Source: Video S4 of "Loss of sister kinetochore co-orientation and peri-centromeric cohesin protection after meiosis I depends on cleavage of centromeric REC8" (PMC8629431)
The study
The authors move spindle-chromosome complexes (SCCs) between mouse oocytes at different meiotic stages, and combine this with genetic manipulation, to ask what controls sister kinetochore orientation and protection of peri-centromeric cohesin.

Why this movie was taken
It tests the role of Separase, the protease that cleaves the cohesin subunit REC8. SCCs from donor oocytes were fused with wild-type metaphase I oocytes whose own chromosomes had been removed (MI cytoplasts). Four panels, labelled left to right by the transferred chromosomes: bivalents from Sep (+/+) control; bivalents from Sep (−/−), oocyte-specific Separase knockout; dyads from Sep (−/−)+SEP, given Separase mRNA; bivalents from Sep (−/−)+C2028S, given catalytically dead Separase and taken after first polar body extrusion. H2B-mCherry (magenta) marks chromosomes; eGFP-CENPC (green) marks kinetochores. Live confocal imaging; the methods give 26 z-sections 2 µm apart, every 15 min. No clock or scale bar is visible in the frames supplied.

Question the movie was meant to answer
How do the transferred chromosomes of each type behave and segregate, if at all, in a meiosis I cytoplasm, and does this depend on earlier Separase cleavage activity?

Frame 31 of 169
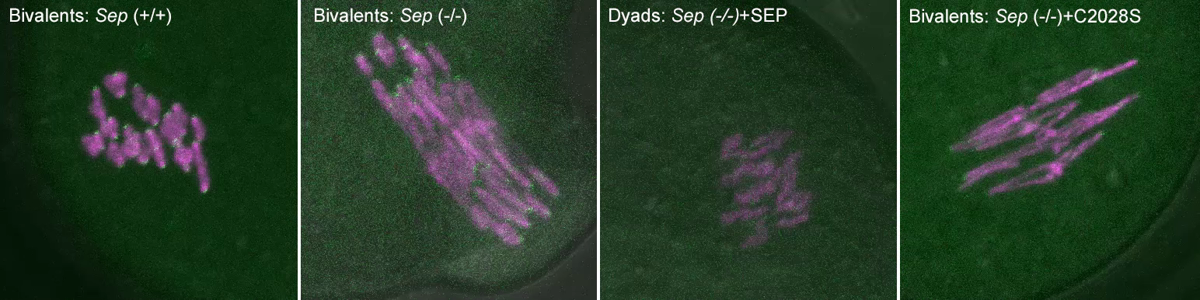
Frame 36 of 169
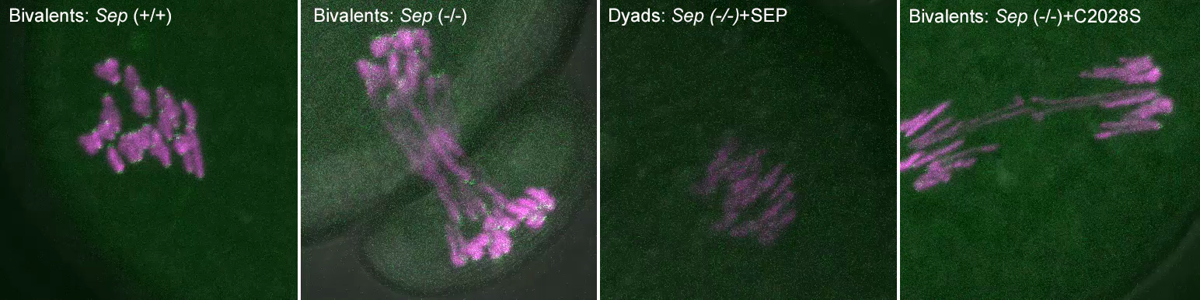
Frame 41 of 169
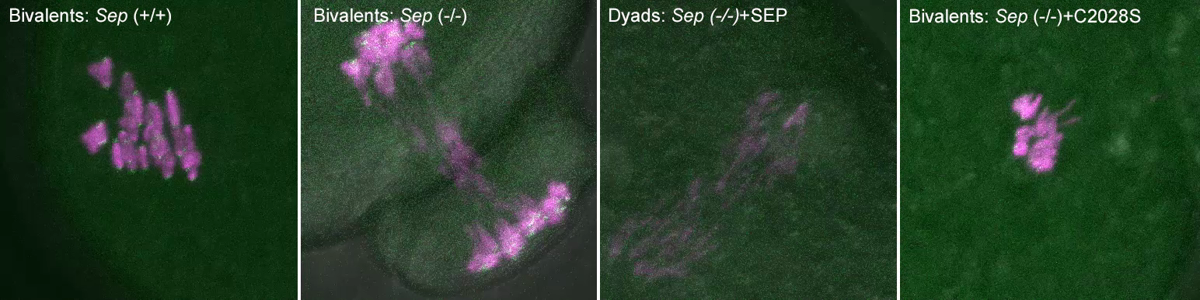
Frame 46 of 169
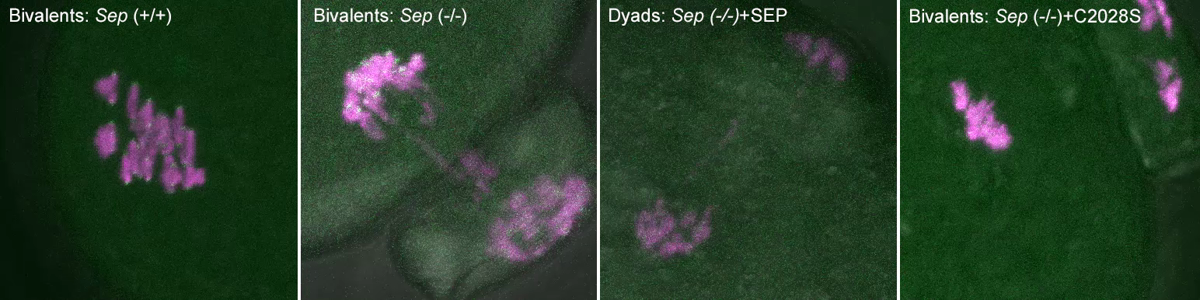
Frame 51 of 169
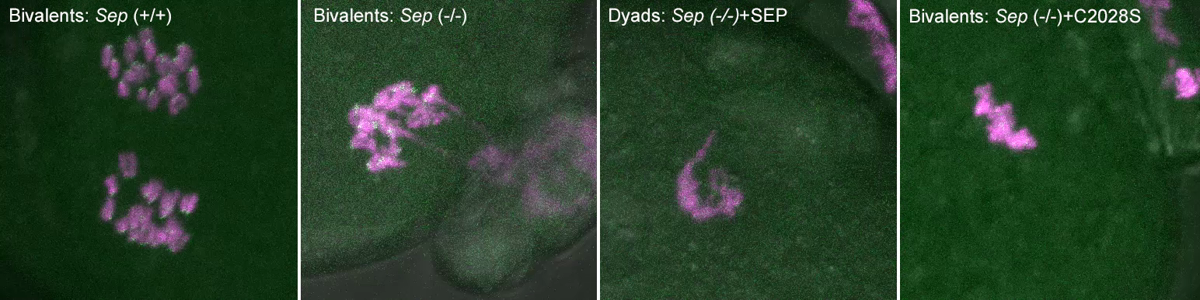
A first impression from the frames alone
Separase-exposed dyads stay together for several imaging steps, then split abruptly in a meiosis I cytoplasm. Seen: the dyads stay one loose array from frame 1 to 38, draw out into two groups at 41 and are two compact sets at 46, at about the time the bivalent sets divide (31-51). Known: dyads have no chiasmata, so an orderly split needs sisters facing opposite poles and loss of peri-centromeric REC8. Inference: cohesion survived until the cytoplast entered anaphase. Earlier cleavage therefore probably left dyads competent to split (co-orientation and protection both gone) rather than already falling apart. Steady leakage from leftover injected Separase would more likely have scattered single chromatids before anaphase.

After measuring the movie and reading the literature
Transferred dyads split in one meiosis-I anaphase step
In the one filmed mouse egg of this kind, chromosomes already exposed to Separase stay in one group for about an hour and three quarters in a meiosis I egg, then part into two sets of thinner strands within one 15-minute step, as the source paper already shows.

The question was whether dyads from a Separase-rescued oocyte, placed in meiosis I cytoplasm, hold together and then split suddenly, and what that says about their cohesion. What the movie cannot test comes first: sister kinetochore pairs are unreadable in this panel, and there is no REC8 stain, no host without Separase and no anaphase reporter. The mechanism is therefore inferred. The film shows one such oocyte.

In that oocyte the sight is real. The file repeats each image about five times and Fig 3C dates images 15 minutes apart, so frames 1-38 are eight images over about 105 minutes. In all eight the chromosomes form one loose array. The distance between its halves is 43-62 pixels, then 220 in the next image, with an empty middle. The three bivalent panels divide between images 7 and 11 and the dyads at 9, but these are separate oocytes, so synchrony is loose.

The products are thinner: rod width falls from about 9-11 to 6-7 pixels, while in the control and dead-Separase panels it stays about the same. This favours single chromatids. Some evidence is less clean. Width already drifts down before the split; a second estimator drifts in the controls too; one of ten early off-plate objects is thin; and five of seven small pieces at frames 30-35 carry little H2B, in a panel that is dimming. Early loss of a few sisters cannot be excluded, though nine of ten early objects look like whole dyads. The thin rods form no stable plate afterwards by eye.

Video S1 is the better test. One wild-type dyad set beside host bivalents stays whole and divides in the same image as the bivalents. The paper counts 13 of 17 such separate pairs and 24 of 26 fused ones. No injected Separase is present there, so leftover enzyme is not needed, yet it could contribute once anaphase releases it.

The reader's interpretation, cohesion held until anaphase and earlier cleavage left dyads competent, is thus supported in timing and untested in cause. It is also the authors' own: this oocyte is Fig 3C, twelve are plotted in Fig 3B, and the conclusion is stated for wild-type dyads with Fig 1. PMC12436617 supports the same principle.

A loose end remains. The Fig S3 legend and Video S5 describe +SEP material that still had dyads after division in the cytoplast, as if some donors were taken at meiosis I. Narrowing here favours the Dyads label for this oocyte, at moderate confidence.

Verdict: observation confirmed in one oocyte, and already in the source paper.

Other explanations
1. Slow leakage of leftover injected Separase (about 0.05): predicts scattered thin rods before anaphase. Against: 9 of 10 off-plate objects at frames 10-25 have dyad-like width and H2B. For: one 6.9 px object, gradual narrowing, low-H2B pieces at 30-35. Loss of a few sisters early is not excluded.
2. Donor Separase contributes to the cut but only once released at anaphase (about 0.2, compatible with the main reading, so not exclusive): gives the same picture. The movie cannot say whose Separase acts. Wild-type dyads with no injected Separase behave alike, so it is not needed.
3. The set was really MI bivalents from a +SEP donor (about 0.12): the S3 legend says +SEP dyads were made after fusion, and S5 +SEP chromosomes mostly form a plate and divide again; the Fig 3D legend speaks of bivalents forming dyads. Against for this oocyte: the Dyads label, FWHM narrowing not seen in C2028S or WT, and no stable plate afterwards.
4. Whole dyads going randomly to each pole (about 0.03): predicts unchanged width. Not directly refuted by kinetochores, which are unreadable.
5. Repeated frames, focus or dimming (below 0.02): repeats inflate the apparent wait, but the two sets persist for several images.

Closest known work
PMC8629431 (opened, source): nearest; same oocyte and same conclusion, with wild-type dyads beside host bivalents as a clock. Left as new: only the explicit argument that stability before anaphase speaks against leakage from injected Separase, which the movie does not prove.
PMC12436617 (opened at passages): Separase-null oocytes; when sister kinetochores were not individualised in the preceding division, later Separase yields dyads and hardly any chromatids. Same principle, no transfer to MI cytoplasm. It also reports sister separation in MII without APC/C activation.
PMC8013787 (opened at passages): APC/C activation in mouse MII separates sister centromeres without spindle tension. Same end point, different trigger.
Not opened, cited only through the above: Gryaznova 2021; Nicklas 1977; Paliulis and Nicklas 2004.

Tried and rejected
CENPC foci as a test of sister orientation: failed in this panel, worked in WT. H2B total per set, or per rod, as a test of equal halving: rejected because of threefold dimming and material leaving the crop. Skeleton width: kept only as weak support because it also drifts in the controls. Absolute widths between panels not compared, since zoom and chromosome stretch differ. Exact count of 20 chromatids: not possible. Gryaznova 2021 not opened (a guessed id, a check, was another paper).

